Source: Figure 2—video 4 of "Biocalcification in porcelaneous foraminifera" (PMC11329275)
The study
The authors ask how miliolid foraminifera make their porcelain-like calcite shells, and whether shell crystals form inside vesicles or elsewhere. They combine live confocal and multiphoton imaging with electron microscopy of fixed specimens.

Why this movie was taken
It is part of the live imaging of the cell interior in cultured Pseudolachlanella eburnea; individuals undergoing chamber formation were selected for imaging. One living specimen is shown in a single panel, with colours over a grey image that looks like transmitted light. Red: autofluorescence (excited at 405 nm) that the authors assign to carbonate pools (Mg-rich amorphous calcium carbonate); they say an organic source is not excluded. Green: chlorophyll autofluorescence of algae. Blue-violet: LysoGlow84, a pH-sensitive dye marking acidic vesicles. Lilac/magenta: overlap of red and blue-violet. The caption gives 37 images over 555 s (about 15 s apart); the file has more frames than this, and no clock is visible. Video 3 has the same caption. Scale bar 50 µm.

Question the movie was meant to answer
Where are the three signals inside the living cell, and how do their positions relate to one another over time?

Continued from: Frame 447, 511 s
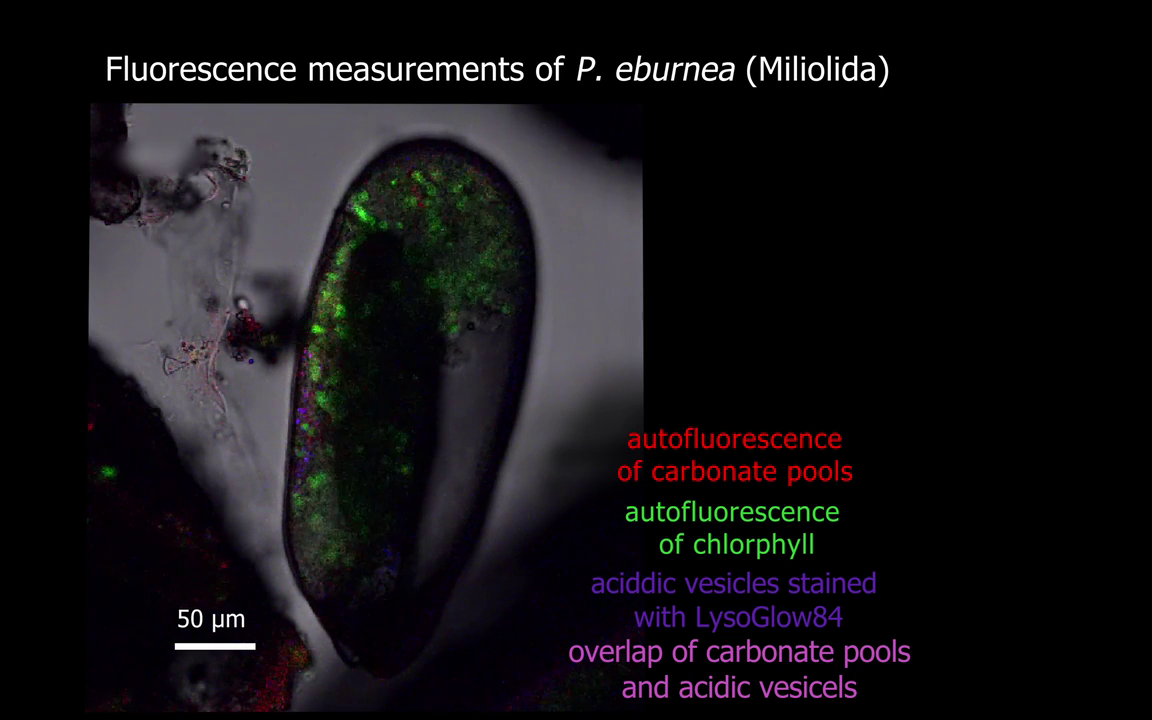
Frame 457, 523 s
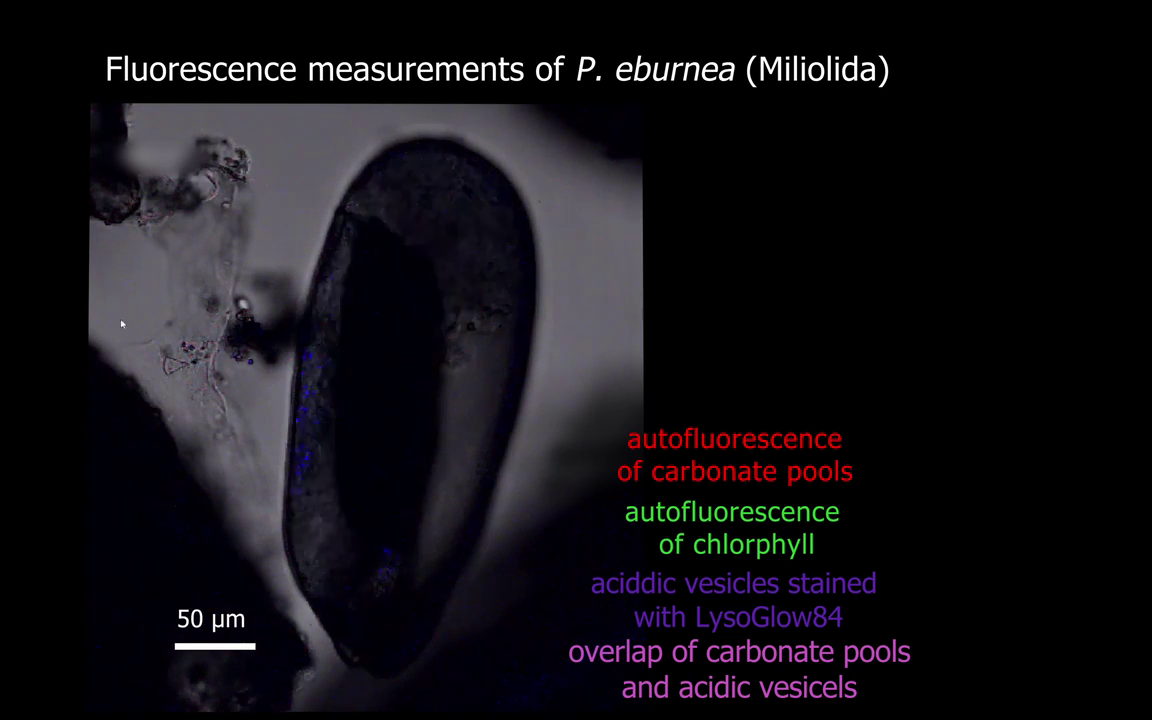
The cell keeps its acidic and carbonate-bearing vesicles mixed along the outer wall of the flank while the neighbouring algae barely move. By 517–519 s, several wall spots at mid-flank show stronger overlap of carbonate-assigned signal and LysoGlow84. This is the 268–280 s stretch replayed, so it isn't a second mixing event.

At 523 s chlorophyll and carbonate signals disappear together, again a switch to LysoGlow84 alone. The remaining acidic spots lie at nearly the same heights along the wall as the overlapping spots moments earlier, and the lobe in the clear chamber keeps its shape. That suggests a nearby acquisition time. Those spots therefore contain real LysoGlow84-channel signal, though a vesicle holding both contents still can't be told from tightly packed neighbours.

A particle outside the shell also keeps this signal. It could be an acidic compartment in a pseudopod, dye bound to debris or autofluorescence, so the channel alone doesn't prove acidity. The alga-rich rounded end again shows almost none.

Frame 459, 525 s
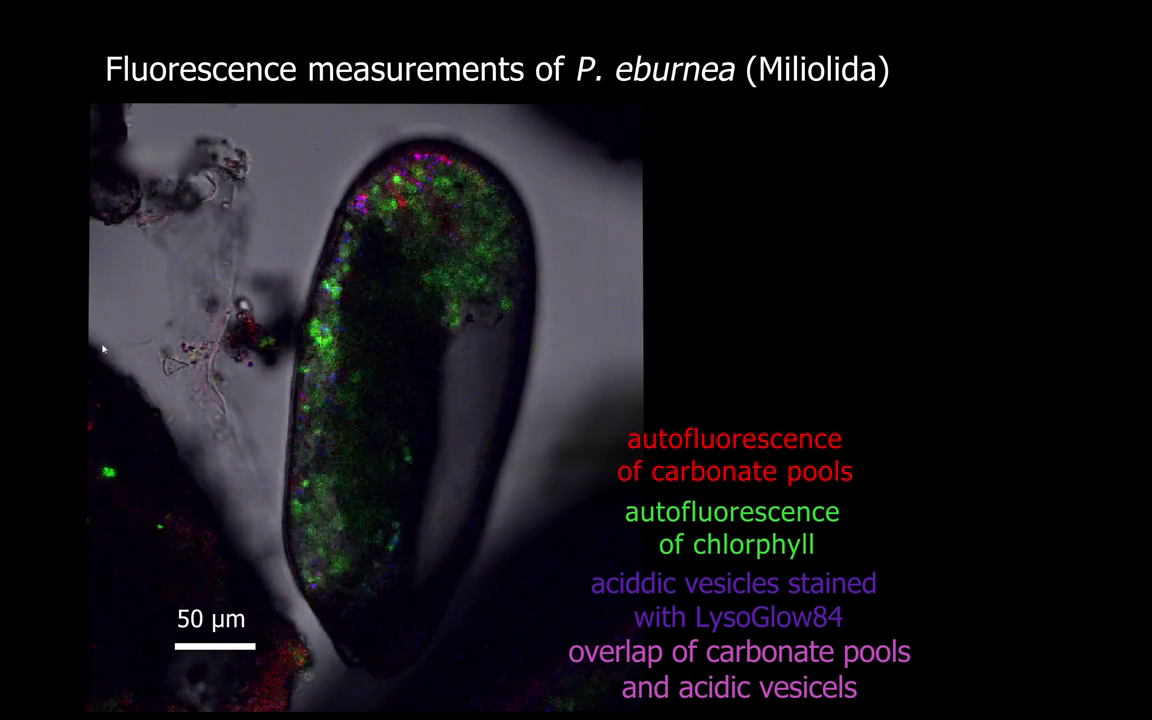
The cell is back at the start of the replayed recording, not redistributing its vesicles. Chlorophyll, carbonate-assigned signal and the overlapping spots at the shoulder and inner rim all return at once, and the lobe in the clear chamber disappears, as at 39 s and 282 s, so this is no third event.

If the loop joins the last image to the first, it does compare the cell's two end states. Overlapping vesicles mark the shoulder and rim at the start, whereas LysoGlow84 spots concentrate at mid-flank near the end, a net regrouping. The cell also ends with a granular lobe in the clear chamber beside the core that it lacked at the start, while the rest of the cytoplasmic edge lies within a few micrometres of its first position. The chamber thus gained a small protrusion but did not fill in this plane.

The acidic-channel particle outside the shell keeps its place, which favours dye-bound or autofluorescent debris over a moving pseudopodial vesicle. On the upper flank, a few LysoGlow84 spots touch algal clumps; these could be neighbouring vesicles or local digestion, while most algae lack clear acidity.

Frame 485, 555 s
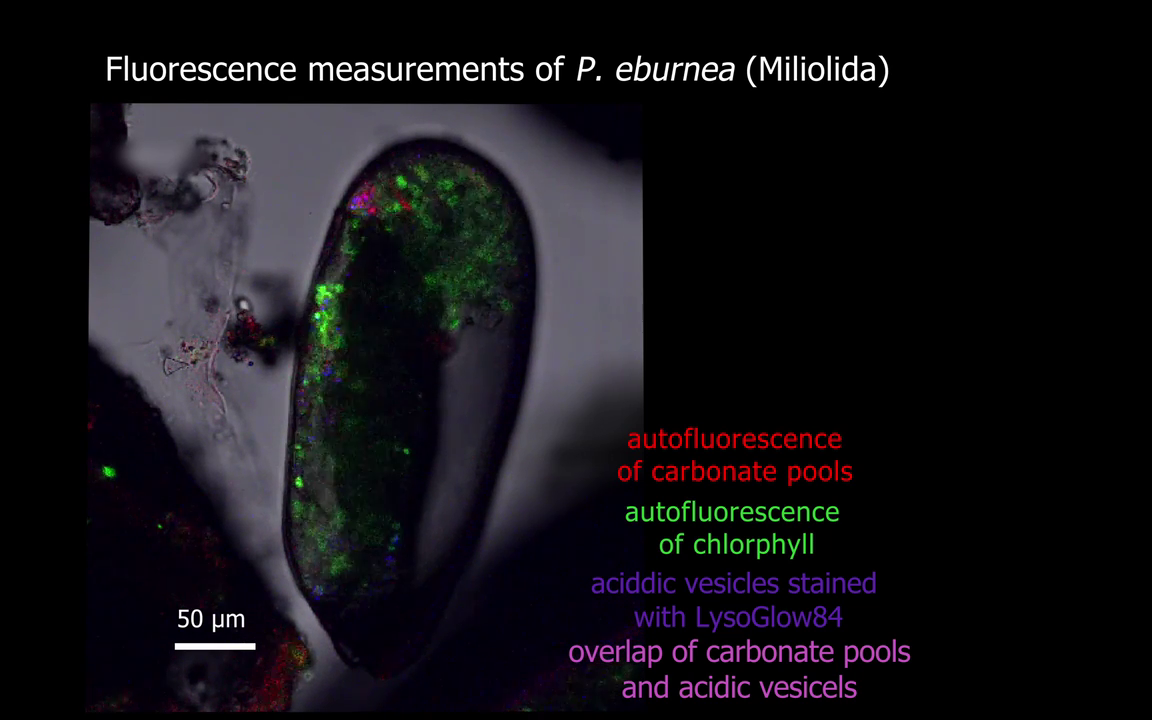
The cell's replay now covers roughly 39–67 s, so this is not a third regrouping, but it shows again how the fast flank flow begins. Between 530 and 540 s, a small clump on the upper flank moves about 15–20 µm toward the shoulder, and the larger algal group below it shifts the same way and packs together. The upper clump then fades by 550–555 s, leaving the gap; it apparently moved on ahead of the group and left the optical section.

The overlapping spots inside the rim disappear at about 533 s, at the same image change in which the lobe begins to bulge from the core into the clear chamber, reaching about 12 µm by 547 s with faint carbonate-assigned signal. The lobe darkens the transmitted-light view, so it is a real protrusion and not carbonate coming into focus. The rim loss and the protrusion need not be linked, and no carbonate is seen moving between them. The shoulder cluster enlarges but keeps both carbonate and LysoGlow84 signals to 555 s, probably as a mixed group of vesicles, while the nearby streak still lacks obvious acidity. No new shell is evident.

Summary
This miliolid carries algae, acidic vesicles and carbonate-assigned pools in one moving cytoplasm inside its shell. The movie replays one recording: 39–280 s is a full pass, 282–523 s repeats it, 0–37 s shows its end and 525–555 s its beginning. Each image stands for about 15 s but is shown for about 7 s, so label times are not acquisition times.

Early in the pass (39 s), carbonate and acidic signals overlap at the shoulder and inside the rim of the rounded end. The rim spots are lost by 47 s and the shoulder cluster between 123 and 130 s. Flank algae and vesicles flow toward the rounded end from the start, fastest at 39–81 s (about 0.3 µm/s), close the shoulder gap by about 171 s, then nearly stop. A lobe about 12 µm across bulges into the clear chamber by 61 s, gains carbonate-assigned signal, then loses it between 178 and 185 s as it turns loose and granular. The rest of the edge barely moves, and no new shell is recognisable. Late in the pass, carbonate-assigned signal builds at standing acidic vesicles along the outer wall at mid-flank.

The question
The movie answers this partly. Chlorophyll fills the rounded end and flank. Acidic vesicles lie mainly along the outer flank and near the narrow end, plus the shoulder and rim early on. Carbonate-assigned signal is more restricted, and its overlap with LysoGlow84 changes: shoulder and rim at 39 s, upper flank at 143–178 s, mid-flank wall at 278 s. On the flank, few acidic spots carry carbonate signal at 81 s and nearly all do by 278 s. Some overlapping spots move 6–7 µm with both signals together, which suggests shared or attached compartments. The rounded-end streak and the lobe carry carbonate signal without obvious acidity. One plane cannot prove shared vesicles or show whether crystals form inside them, and the two channels' emission ranges overlap, so some spillover is possible.

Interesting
1. The lobe beside the clear chamber fills with carbonate-assigned signal, then loses it within one image as its structure loosens. It could be a protrusion releasing carbonate, or damaged or discarded cytoplasm. The change is well supported, its meaning is not. Volumetric imaging with a seawater tracer such as calcein would test release.

2. The carbonate-assigned streak persists, though it dims, and drifts about 10 µm with the neighbouring algae. It is therefore carried by cytoplasm and is unlikely to be part of the shell wall; it could be a non-acidic carbonate store or an organic inclusion. Correlated Raman or cryo-electron microscopy with elemental analysis would test this.

3. Most algal clumps lack obvious LysoGlow84, although a few acidic spots touch them. LysoGlow84 shines brightest near pH 4–5 (PMC4344609), so mildly acidic compartments could be missed. Algae or their chloroplasts may be retained for a time, as chloroplasts are in another miliolid (PMC10569721). Confidence is low. A second pH probe, pulse-chase feeding and chlorophyll-fluorescence measurements of photosynthesis would help.

